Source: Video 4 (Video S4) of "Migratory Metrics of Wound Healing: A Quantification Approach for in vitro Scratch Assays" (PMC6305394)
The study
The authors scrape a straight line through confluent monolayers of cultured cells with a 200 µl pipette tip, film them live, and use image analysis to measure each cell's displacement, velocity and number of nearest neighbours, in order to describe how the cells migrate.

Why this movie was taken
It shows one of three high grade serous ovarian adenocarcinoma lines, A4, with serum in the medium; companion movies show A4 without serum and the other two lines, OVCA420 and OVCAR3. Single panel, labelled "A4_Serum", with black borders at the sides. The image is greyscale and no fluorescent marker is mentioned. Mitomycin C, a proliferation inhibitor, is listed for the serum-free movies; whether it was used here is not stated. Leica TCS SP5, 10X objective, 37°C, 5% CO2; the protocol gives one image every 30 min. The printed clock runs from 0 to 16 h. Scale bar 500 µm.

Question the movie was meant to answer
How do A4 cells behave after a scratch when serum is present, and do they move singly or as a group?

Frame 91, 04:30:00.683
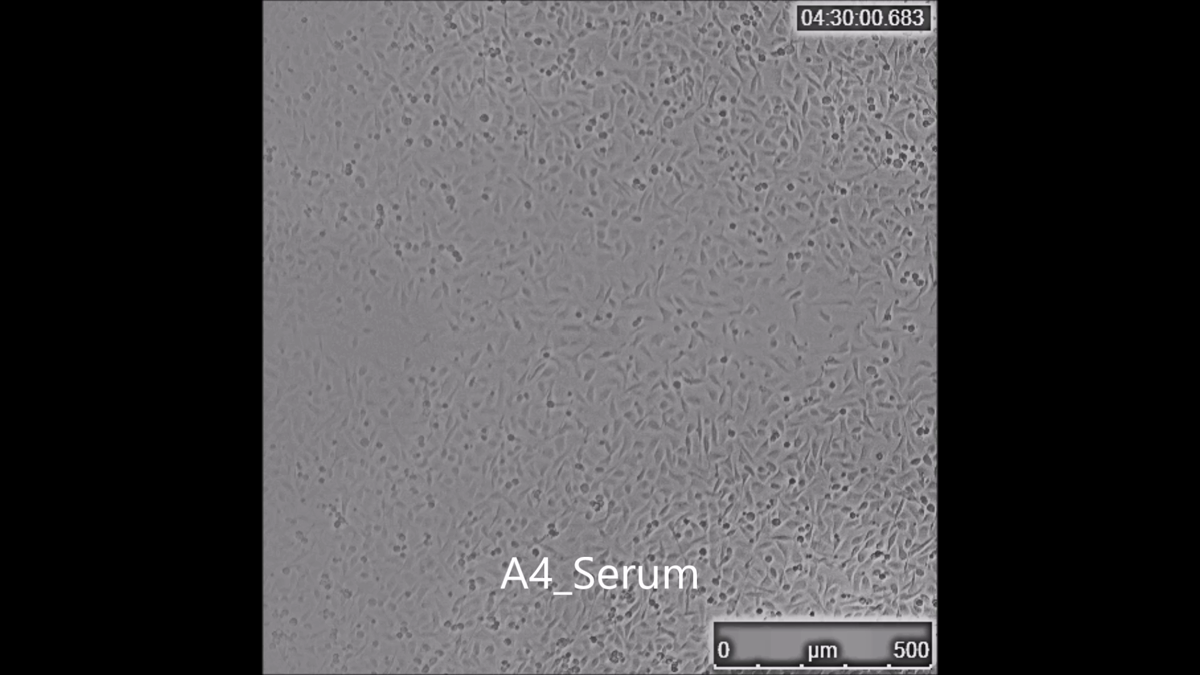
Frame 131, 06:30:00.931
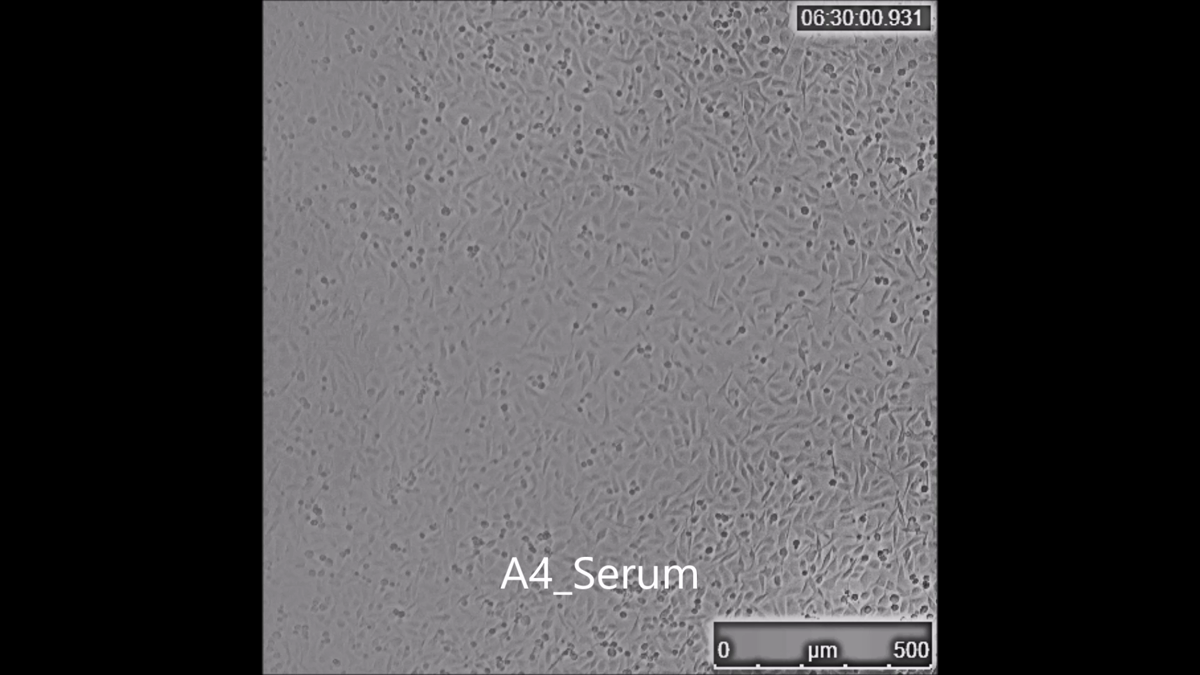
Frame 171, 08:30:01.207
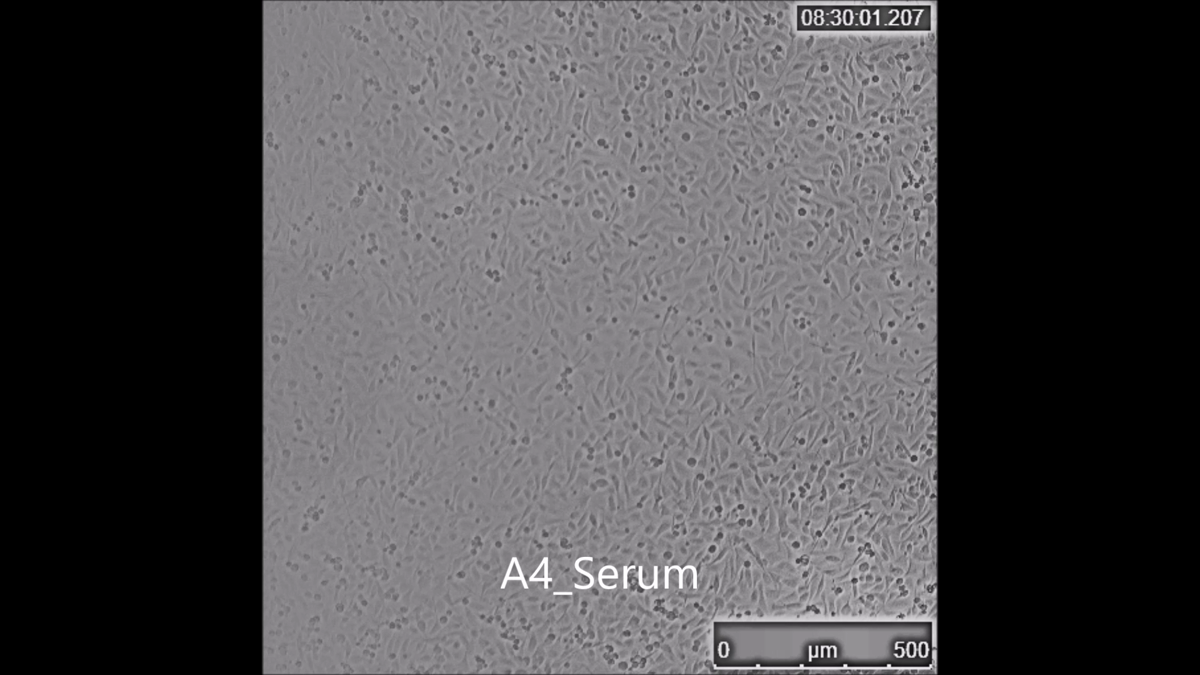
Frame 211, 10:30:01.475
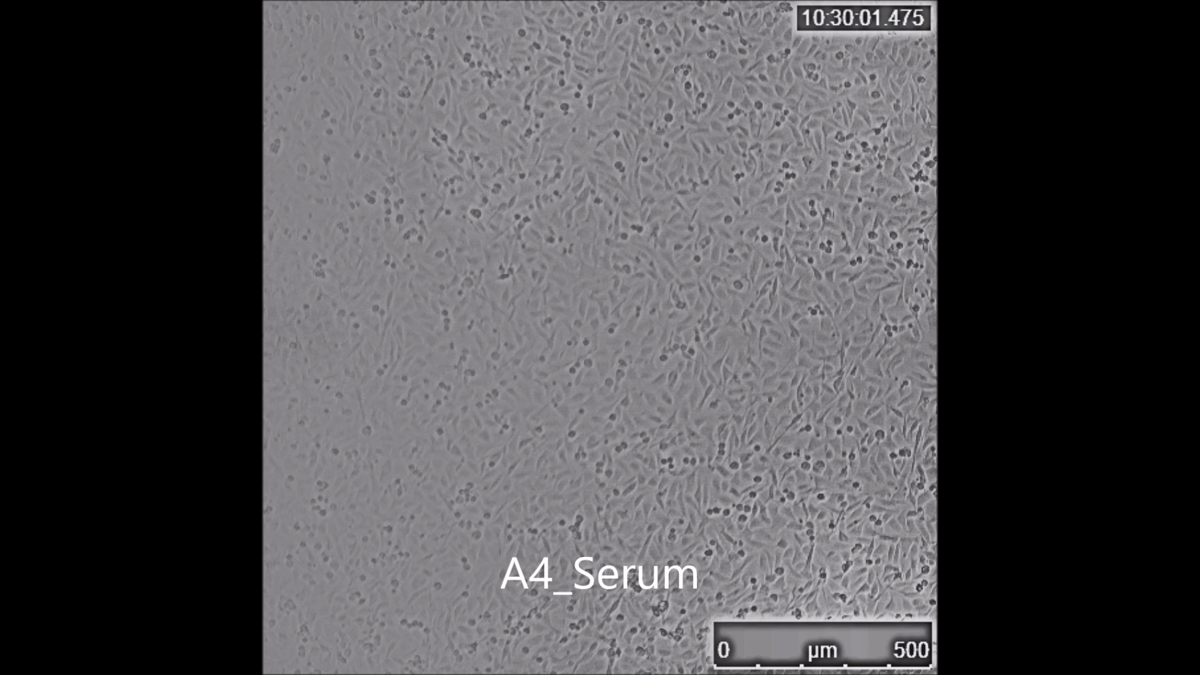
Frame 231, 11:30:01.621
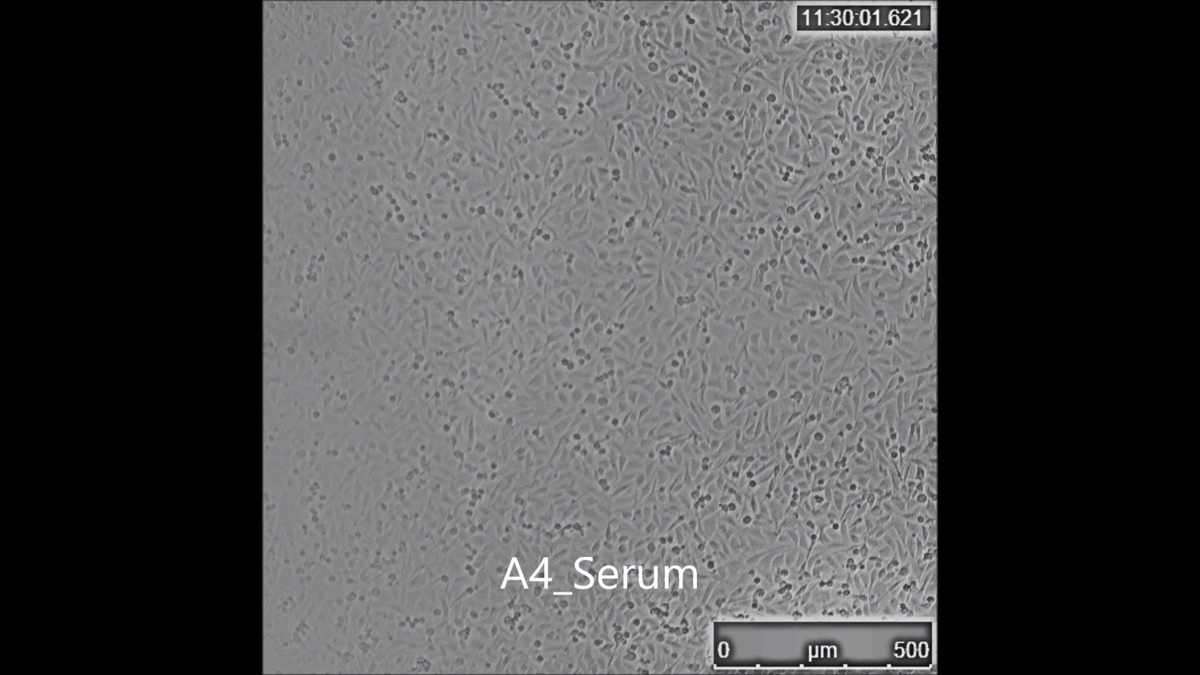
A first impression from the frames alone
Wound-axis alignment flips after closure and then strengthens without a free edge. Seen: the elongated cells that first reach the last of the gap lie slightly more often along it than across it (4-4.5 h). By 6.5 h cells in the former wound lie across it about twice as often as along it. The bias is about 40% against 25% at 8.5 h and about three to one at 13.5 h, although individual groups turn over within half an hour to an hour. Inference: the population keeps or rebuilds a memory of the closed wound's direction while individual cells do not. Fading polarity would predict a decaying bias. Interpenetrating opposed streams, alignment copied from the flanks, or matrix tracks laid down by the invading cells could each produce it. The flip suggests that the late order is not simply left over from edge-cell orientation.

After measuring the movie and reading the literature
Healed scratch mostly just matches its surroundings
After the scratch closes, cells in the old gap point across it more often than along it, but so do cells outside the gap, part of this tilt comes from the imaging, and growth with time is hinted at only in a narrow band where the two sides met, not shown for the gap as a whole.

The claim is that A4 cells in a healed scratch turn from lying along the wound to lying across it, and that this order then grows with no free edge left, implying a memory of the wound.

What could not be tested comes first. There is no unscratched well, flanks lie within about 600 um of the wound, and there is one field per condition. The cause of the order is therefore untested.

The raw counts hold: across to along 212:86 at 6.5-8 h and 158:52 at 12.5-14 h. The along phase exists only weakly, in the gap centre at 2-3.5 h (35 along, 18 across), not at 4-4.5 h.

The missing control removes the wound-specific reading for the strip as a whole. Flanks show the same bias, and earlier, while the gap is open. Over 21 time points after 6 h the wound-flank difference is 0.001 (95% interval -0.046 to 0.043). The early difference, -0.207±0.032, shows that the method can find one. No whole-strip trend appears in five of five settings, although an earlier run with a looser filter gave p=0.03 in one of four.

One result goes against this. In the central band, which holds the last-closing line, order rises after 6 h (p=0.014; p<0.05 in three of five settings), and round bodies there do not change. The seam in A4 without serum rises too. But only 3 of 5 and 4 of 5 segments along the seam rise, neither mean is clear of zero by two standard errors, other strips drift as fast the opposite way, and the band was chosen after seeing the data. It is a lead, about 15% likely, not a finding.

The bias itself needs caution: near-round bodies, which should have no direction, are biased the same way. Shape correction leaves 0.19 in the wound and 0.18 in the flank; gradient correction leaves almost none. Flank order still rises in the first hours after every correction, as expected if cells elongate toward an opening; that is inferred.

OVCA420 without serum has across-wound flank order from the first images of a gap that stays open. Local orientations lose most correlation within an hour in wound and flank alike, so fast turnover is confirmed but not special to the wound.

The passages read, Figures 3, 5, 6 and S3 show no cell axes. The nearest opened paper describes elongation travelling back from a scratch and outlasting directed motion. Verdict: counts right, whole-wound memory not supported, a seam effect unresolved.

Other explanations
(a) Order building up specifically at the seam after closure: about 15%. For: S4 centre p<0.05 in 3 of 5 settings, centre minus flank -0.028 (6-10 h) to +0.121 (10.5-16 h); S1 seam rises too. Against: only 3 of 5 segments in S4; centre minus flank over 6-16 h includes zero (0.057, CI -0.022 to 0.126); strips elsewhere drift as fast the other way (y 405: -0.037/h); the strip was singled out after seeing; no multiple-test correction.
(b) Whole-wound memory as claimed: about 3%; wound equals flank, no whole-strip trend.
(c) Order passed from flanks, or simply carried in by arriving cells: these cannot be separated; either fits the best explanation.
(d) All of it optical: about 20% for the field-wide bias; does not explain the early wound-flank gap (still present after correction) or the seam.
(e) Interpenetrating streams: poorly tested. Opposed inward flow at 2-4.5 h (+2.5±0.6, -3.3±0.6 px per 30 min) was not detectable by 6.5-10 h (-0.3±0.8, -0.5±0.6), with 26% of patches matched.
(f) Matrix tracks: not testable here.
(a) and (d) may overlap with the best explanation; percentages are judgements.

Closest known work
Nearest: PMC4109844 (opened in passages). After scratching DA3 cells, stretching waves travel back from the front, cells elongate in the direction of the wound edge, and elongated shape outlasts directionality. Same: scratch-driven elongation behind the front. Differs: eccentricity and motion, not axis orientation of a closed gap against flanks.
PMC3435317 (opened in passages): separates pre- and post-closure phases; front cells shrink, round up and halt after closure. A4 cells here still include many elongated ones to 16 h.
PMC9794538 (opened in passages): structure tensor in a 3T3 scratch; control isotropic, laser-treated cells oriented towards the wound margin. No time course after closure.
PMC13404738: search opening only, not opened.
Left as new: only the unproven late rise at the seam.

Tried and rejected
Repeated frames handled. Rotation control passed. Five detection settings: whole-strip trend absent in all; a check had p=0.03 in one of four with a looser solidity cut. At the strictest darkness threshold the whole strip was slightly below flanks (-0.032, CI -0.056 to -0.010). Long-lived flank pattern (0.18-0.36 at 8 h) disappeared when caption and clock rows were excluded (0.02-0.05). Patch matching matched only 26-32%. A check returned no output and was rerun as checks. OVCAR3 gap objects (-0.55) are probably scratch debris.

